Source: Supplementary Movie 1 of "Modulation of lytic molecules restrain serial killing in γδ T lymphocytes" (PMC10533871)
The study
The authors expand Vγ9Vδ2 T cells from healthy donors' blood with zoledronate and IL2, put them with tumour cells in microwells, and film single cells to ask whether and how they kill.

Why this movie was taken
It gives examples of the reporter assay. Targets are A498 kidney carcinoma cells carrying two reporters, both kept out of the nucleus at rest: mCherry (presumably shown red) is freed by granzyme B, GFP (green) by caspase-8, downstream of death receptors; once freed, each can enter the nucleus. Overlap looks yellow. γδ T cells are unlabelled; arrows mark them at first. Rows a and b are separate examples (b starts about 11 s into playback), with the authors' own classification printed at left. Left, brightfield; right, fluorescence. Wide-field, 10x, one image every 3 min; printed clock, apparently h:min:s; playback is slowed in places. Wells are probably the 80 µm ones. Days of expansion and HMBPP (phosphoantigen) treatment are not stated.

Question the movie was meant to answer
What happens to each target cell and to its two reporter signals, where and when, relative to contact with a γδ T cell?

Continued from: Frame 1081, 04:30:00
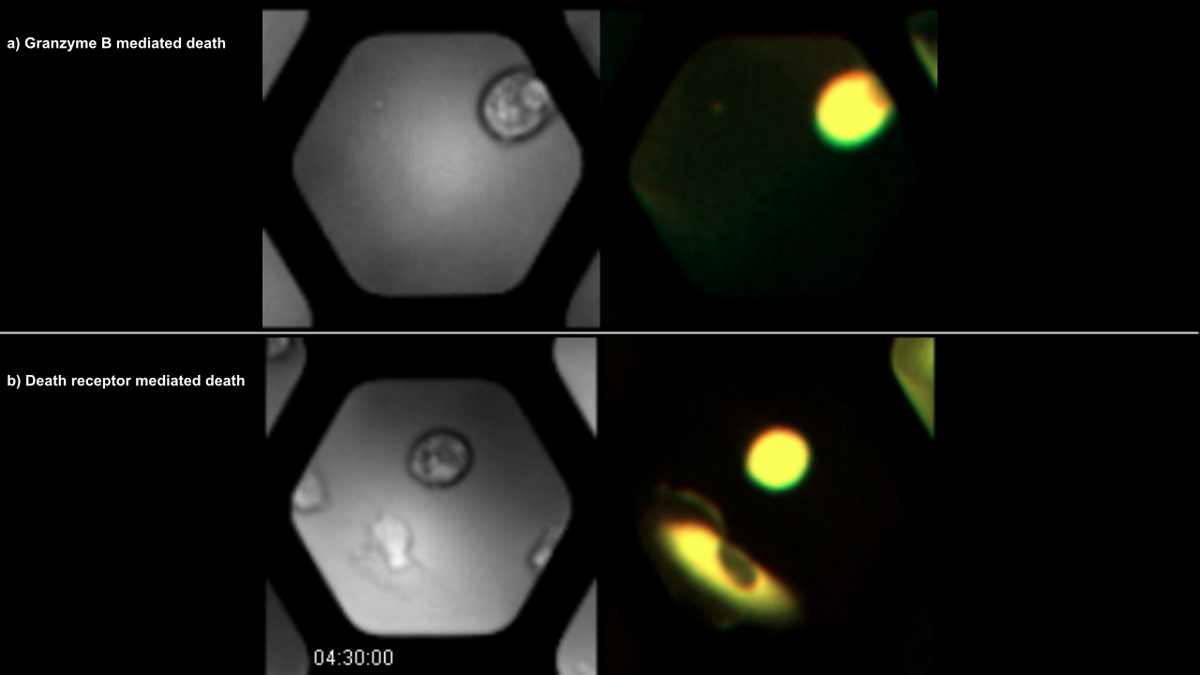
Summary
Vγ9Vδ2 T cells can kill by delivering granzyme B through perforin or by engaging death receptors, which activates caspase-8. In row a, the T cell already lies over its target's thin lamella at time zero and rounds up against it by 3 min. mCherry is entering the nucleus by 3 min and is strong there by 6 min, and the target contracts and blebs by 9 min. Blebbing lasts until about 40 min; the target is then a smooth, bright ball until that sequence stops at 90 min.

In row b, the first target spreads after its initial contact and survives repeated visits. GFP starts to build up in its nucleus at about 02:45, is evident by 03:00 and clear by 03:12–03:15, with mCherry unchanged. It collapses by 03:21, rounds up by 03:24, blebs until about 03:51 and then becomes quiet. Executioner caspases probably drive this collapse by contracting the cortex and releasing adhesions. Its bright corpse shows no gross rupture by 04:30. At least two T cells from 02:24, and finally three, crawl through the well, yet the second target remains attached, with both reporters largely excluded from its nucleus.

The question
The movie answers this partly. Row a is clear: contact by 3 min and probably before, nuclear mCherry from 3 min and collapse at 9 min. GFP is largely excluded at first, but rounding hides any later caspase-8 activity.

Row b clearly shows GFP enriched in the first target's nucleus without comparable mCherry, about 20 min or more before collapse, supporting caspase-8 as the first detectable protease. A late granzyme B hit cannot be excluded, since a T cell lies on the target at 03:18. The delay from the decisive contact is unknown: several T cells touched this target, including two at once at 02:33–02:42, just before GFP began to rise, and were imaged only every 3 min. The second target shows no detectable cleavage by 04:30. Two examples cannot give typical timings, and nothing here identifies the ligand or proves perforin dependence.

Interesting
First, the second target survives contacts that are probably similar to those its neighbour received. It may have fewer death receptors, more c-FLIP, or simply have received less engagement. The difference is clear, its cause uncertain. Longer filming with a calcium sensor, receptor staining, c-FLIP knockdown and FasL or TRAIL blockade would test this.

Second, the death-receptor kill follows mobile, intermittent T-cell contact, including one T cell crawling under the target at 02:42, whereas row a's T cell stays with its target. Caspase-8 signalling may need only brief or cumulative engagement. I am only moderately confident, because T-cell identities were lost and confinement could hold row a's pair together. Labelled T cells, faster 3D imaging and removal of the T cell after timed contact would test it.

Third, both corpses stop blebbing yet keep their reporters, for over an hour in each case. This suggests that lytic, gasdermin-type death did not dominate by either route. I am fairly sure there was no gross rupture, but saturation could hide leakage. Unsaturated imaging with a membrane-impermeant DNA dye and annexin V, for longer, would test it.

